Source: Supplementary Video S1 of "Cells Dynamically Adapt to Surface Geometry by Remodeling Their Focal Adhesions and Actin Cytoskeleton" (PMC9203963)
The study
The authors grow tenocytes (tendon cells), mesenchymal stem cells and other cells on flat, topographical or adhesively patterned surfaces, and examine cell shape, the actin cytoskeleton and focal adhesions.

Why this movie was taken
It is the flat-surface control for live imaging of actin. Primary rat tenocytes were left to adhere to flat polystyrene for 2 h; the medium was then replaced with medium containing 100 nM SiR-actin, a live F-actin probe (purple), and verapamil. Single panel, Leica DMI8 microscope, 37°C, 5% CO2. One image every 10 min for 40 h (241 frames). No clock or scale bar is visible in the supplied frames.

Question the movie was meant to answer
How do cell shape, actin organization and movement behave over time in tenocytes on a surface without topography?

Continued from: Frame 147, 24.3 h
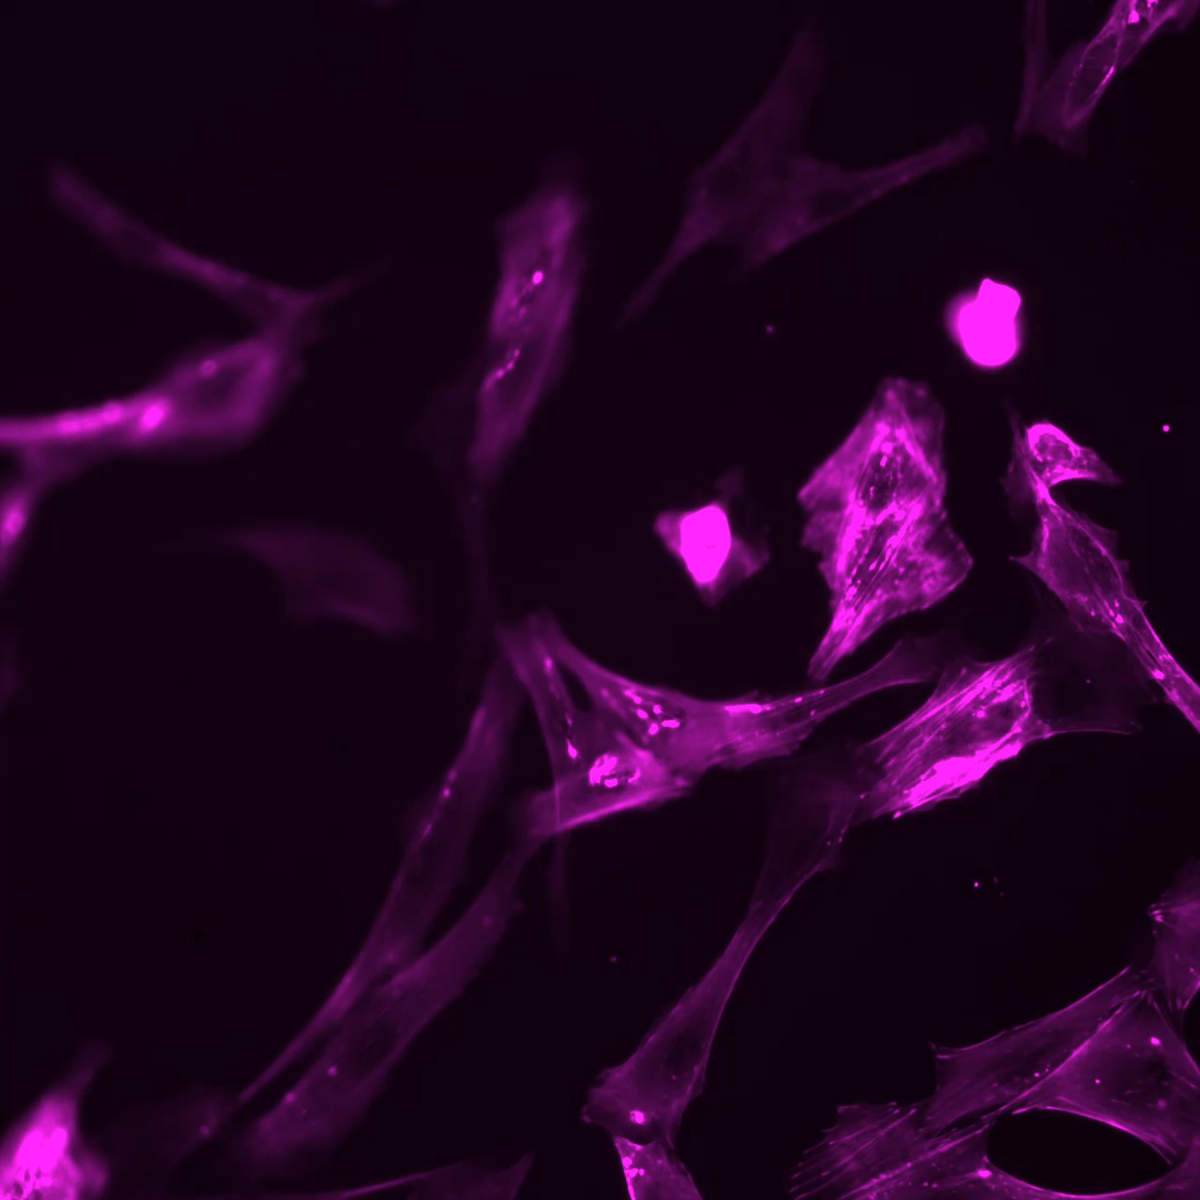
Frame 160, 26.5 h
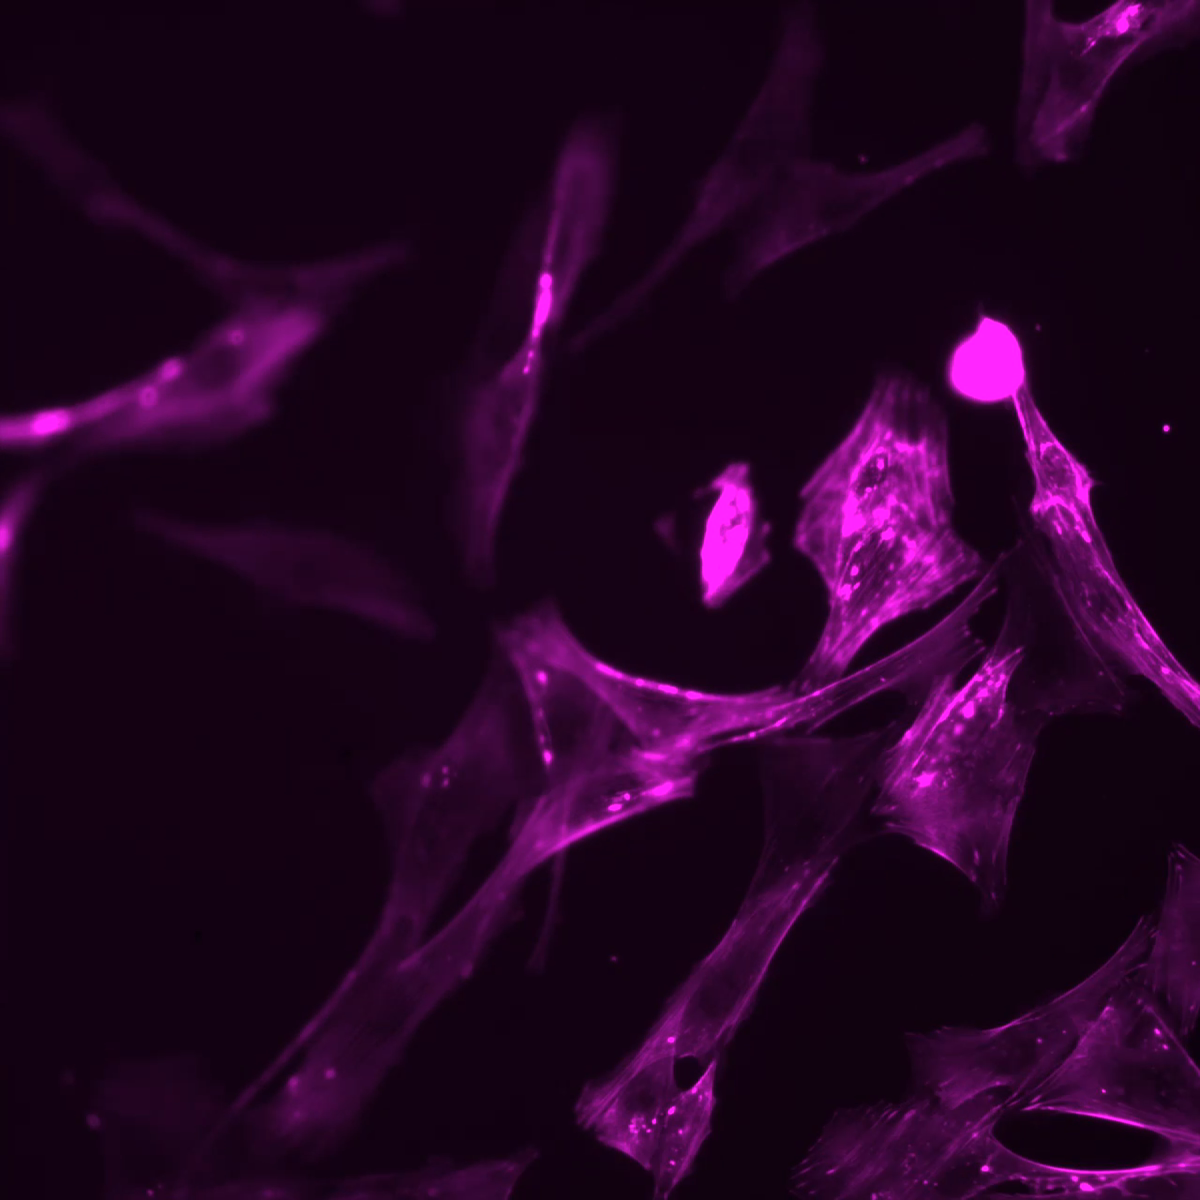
Division and contact continue to reshape the tenocytes, and the long-unpolarized cell finally gains an axis. Its compact centre lengthens by roughly half into a narrow ovoid, mostly by 25.8 h, while its thin margin withdraws on one side. Because little new spread area appears, uneven loss of adhesion fits better than protrusion, and it barely moves.

The puncta-rich cell at the lower spindle's end rounds up by 24.7 h, is two-lobed at 25.0 h and is flattening by 25.3 h: another mitosis, with the daughters staying against their neighbour.

The former triangle loses its dense parallel bundles and spreads into a polygon, consistent with released tension. Beside it, the central network sends a straight, bundle-lined arm past the sisters, and F-actin sharpens along its concave edge, suggesting rising tension there.

At upper right, the small cell now reaches the saturated sphere, which shifts toward it, perhaps pulled because it is weakly attached. A lobe emerges from the sphere's far side, then withdraws by 26.5 h, so spreading there fails.

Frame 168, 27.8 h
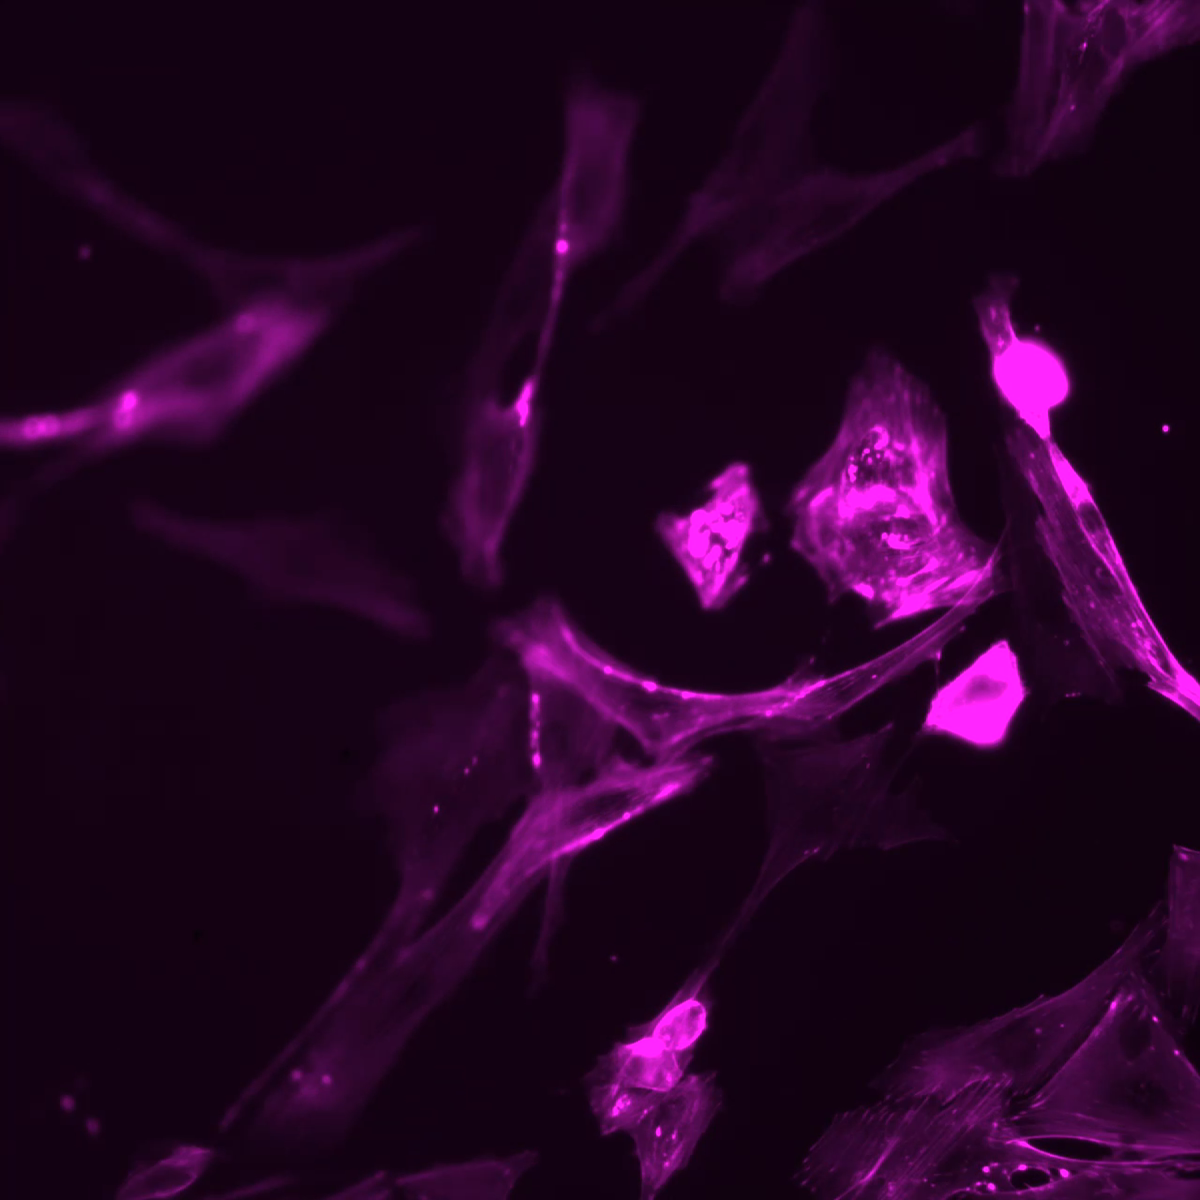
Contraction sweeps through several tenocytes, and two lose most of their spread area. The spindle below the pale cell keeps its length until 27.0 h, shortens abruptly by 27.2 h, and is a rimmed ovoid at 27.3 h. By 27.8 h it looks like two small bodies, so it probably divided; a thin strand still reaches its former neighbour, suggesting incomplete detachment. The polygonal former triangle narrows by 27.7 h, then collapses within 10 minutes into a saturated, angular body. Mitotic entry is plausible, but this cell contracted before without dividing.

The puncta-bearing sisters withdraw their lower tip after 27.3 h, and thick bundles form along that edge, consistent with tension shifting to the remaining adhesions. The long-unpolarized cell flattens into a clumpy diamond, so its new axis did not last.

The upper-right sphere now holds a slender process on its far side from 27.0 h, where its earlier lobe failed, which weakens the death reading further.

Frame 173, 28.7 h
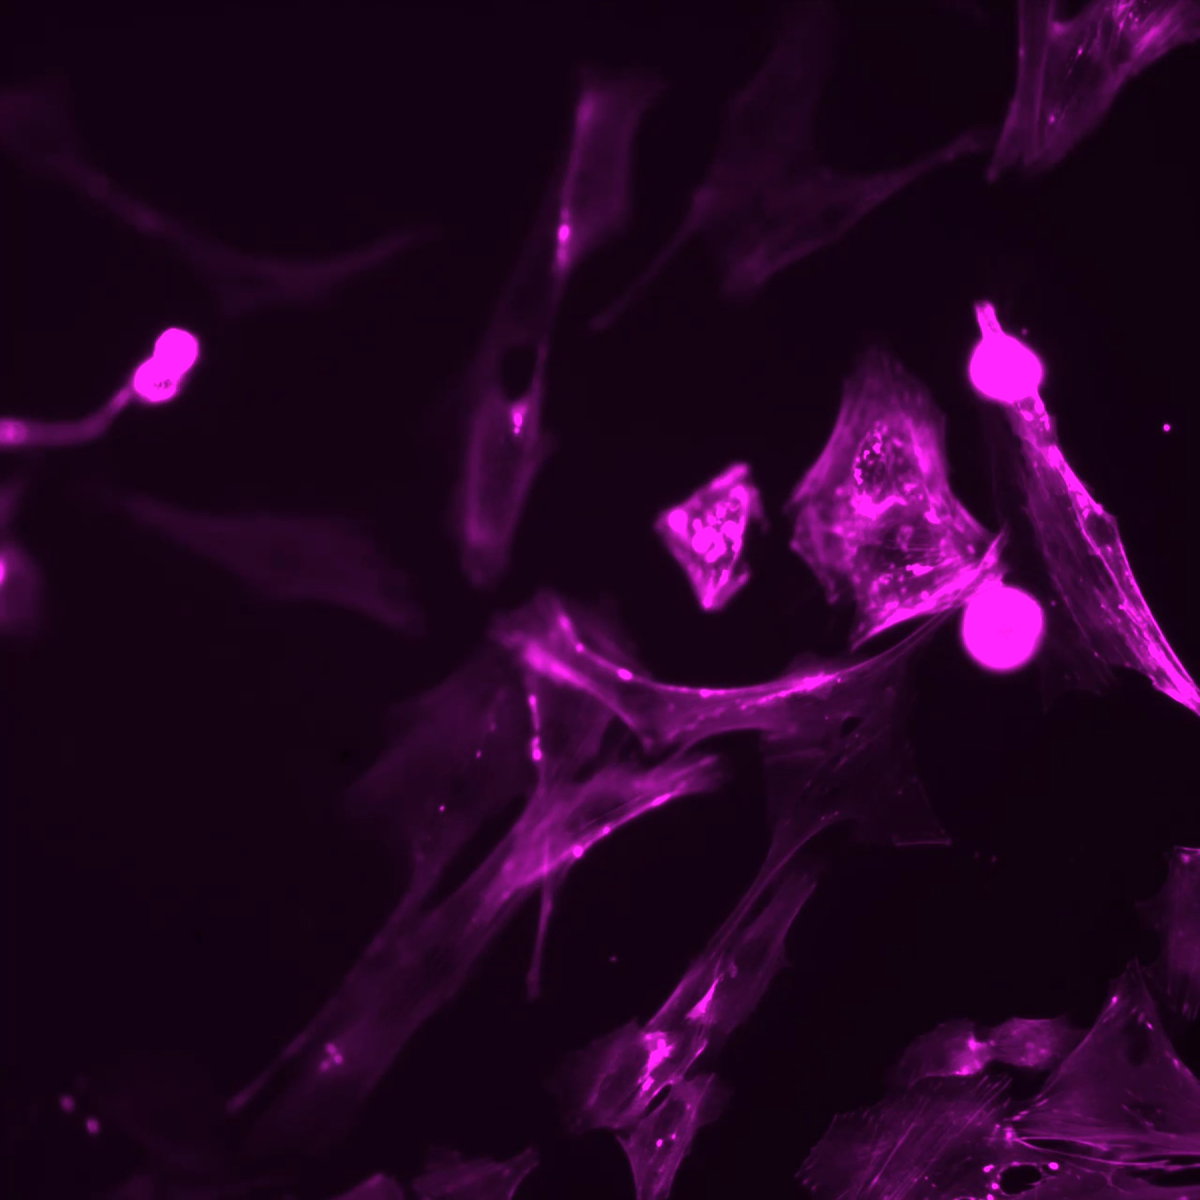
Mitosis takes two more tenocytes through rounding and division in under an hour, while daughters from the last round already regain an axis. The upper-left spindle narrows by 28.2 h, is a bright-rimmed body at 28.3 h and two-lobed by 28.5 h, yet keeps its long tail, so rounding need not free the whole cell. A spread lower-right cell collapses to a small rimmed ovoid at 28.2 h, becomes two bodies by 28.5 h and is flattening at 28.7 h.

The suspected daughters below the pale cell respread and elongate, one along the strand left during rounding. That supports division and fits work in other cells, where retraction fibres that survive rounding guide daughters back over the mother's footprint [PMC7614879].

The former triangle rounds into a smooth sphere by 28.3 h and shifts against the sisters, perhaps drawn by a remaining attachment. It shows no two-lobed stage so far. A slow mitosis is possible, but so is simple detachment, because partial loss of adhesion can also round interphase cells [PMC10165398]. The upper-right sphere's far process narrows instead of spreading. The unpolarized cell and the sisters stay put.

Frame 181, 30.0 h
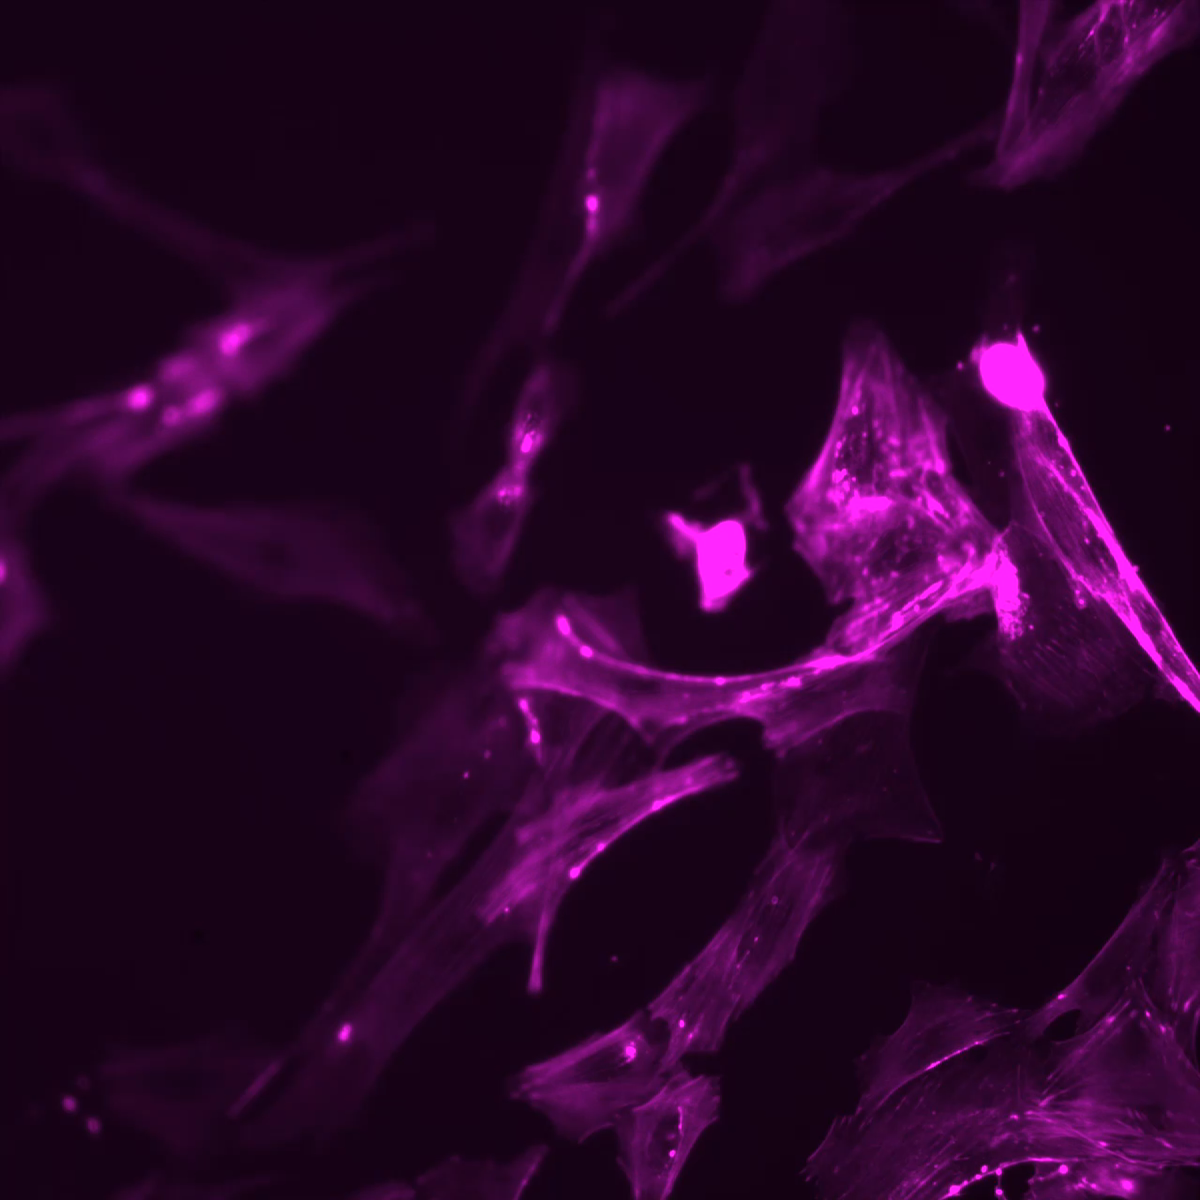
Retained axes speed repolarization after mitosis. The lower pale cell left of the unpolarized one is still spread at 29.0 h, is rimmed and compact at 29.2 h and two-lobed at 29.5 h. By 29.8 h its probable daughters are elongating end to end along its former axis, perhaps guided by residual adhesions. The upper-left pair likewise respreads along the tail its mother kept.

The former triangle was neither dying nor permanently detached. Its sphere loses about a third of its diameter and becomes spiky between 28.8 and 29.2 h, then from 29.5 h a thin, fan-shaped lamella with parallel bundles spreads from it, with bright F-actin heaped against the sisters. So large a loss of rounded volume, with new bundled area along the sisters' lower edge, suggests a hidden division, although flattening alone could also do it. A thin sheet of the neighbouring spindle already lay where the fan appears, so part of the fan may belong to that cell.

The long-unpolarized cell contracts from 29.3 h into a saturated, angular body, leaving faint strands where its margin lay. This is slower than its neighbour's mitotic rounding; adhesion failure, early death or mitotic entry could explain it. The upper-right sphere withdraws its far process after 29.5 h, so that foothold also fails.

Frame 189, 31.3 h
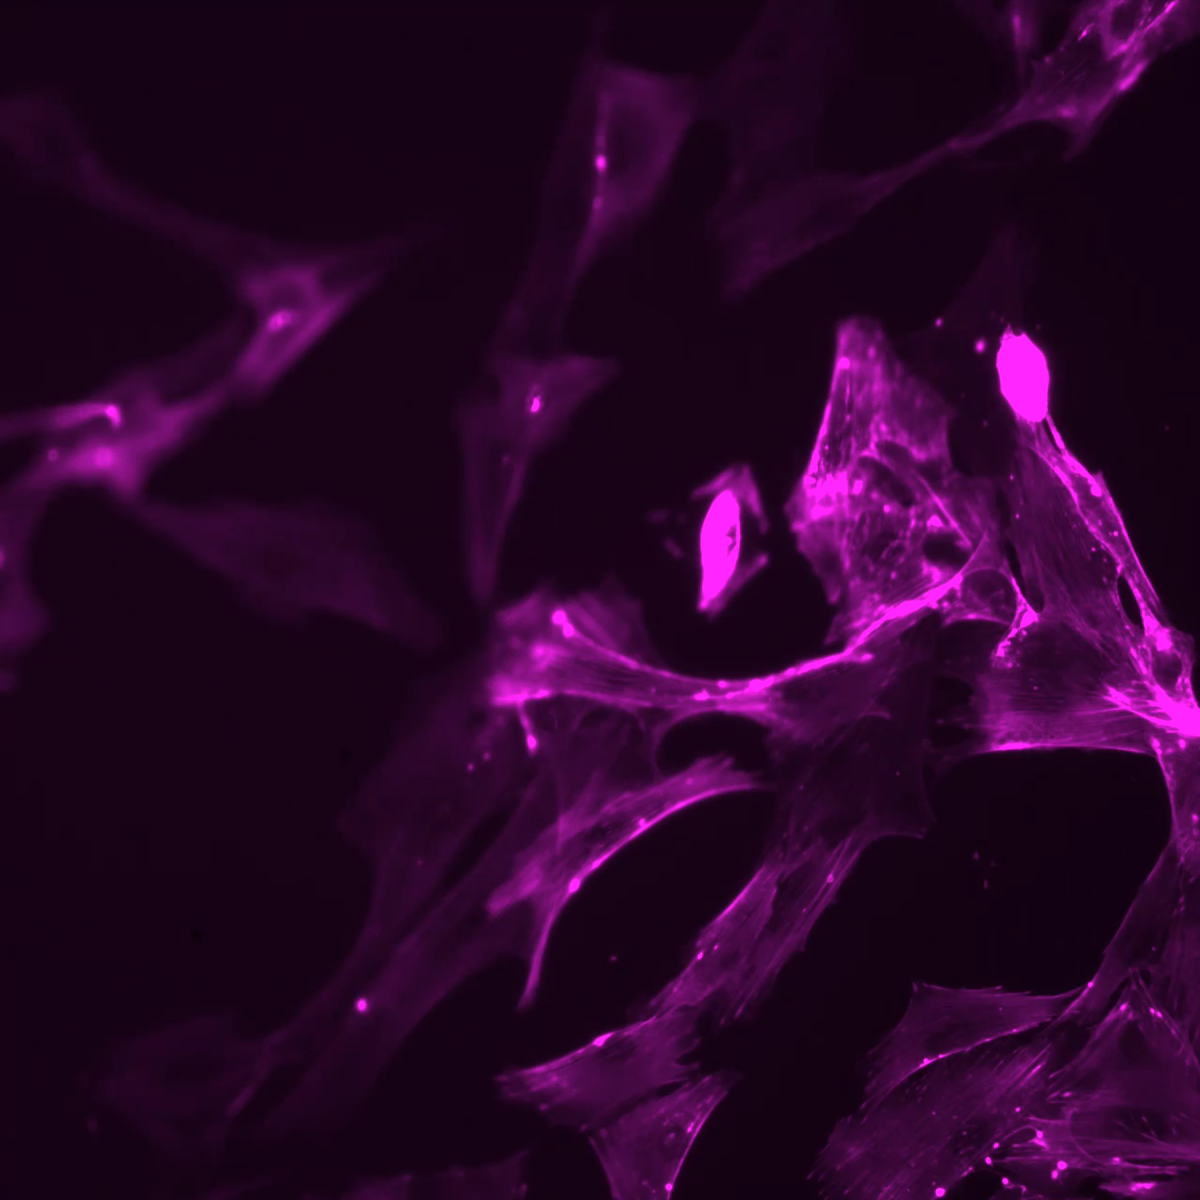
The former triangle turns exploratory spreading into tension by attaching to its neighbours. Its lamella keeps expanding until about 30.7 h, and reaches toward the central network by 31.2 h. F-actin then forms parallel bundles across the cell, converging on a bright junction with the spindle at the right edge. Its lower margin withdraws into a straight, actin-rich edge within 10 minutes, as expected when myosin shortens bundles held at both ends. A process also links that junction to the lower-right cells, so contacts probably supply the anchorage and direction that the plastic lacks.

The long-unpolarized cell withdraws its side arm, becomes a narrow ovoid by 30.5 h and regains a thin margin without dividing, which weakens the mitosis and early-death readings. The upper-right sphere also stays undivided, while the edge bundle of the spindle below it breaks up and gaps open, suggesting tension has shifted.

The upper-left daughters separate along their shared axis. The lower pale daughters stay in contact but diverge in shape: the lower one remains a slender strand on the mother's axis, while the upper one widens across it into a small triangle. The mother's axis therefore guides respreading only at first.

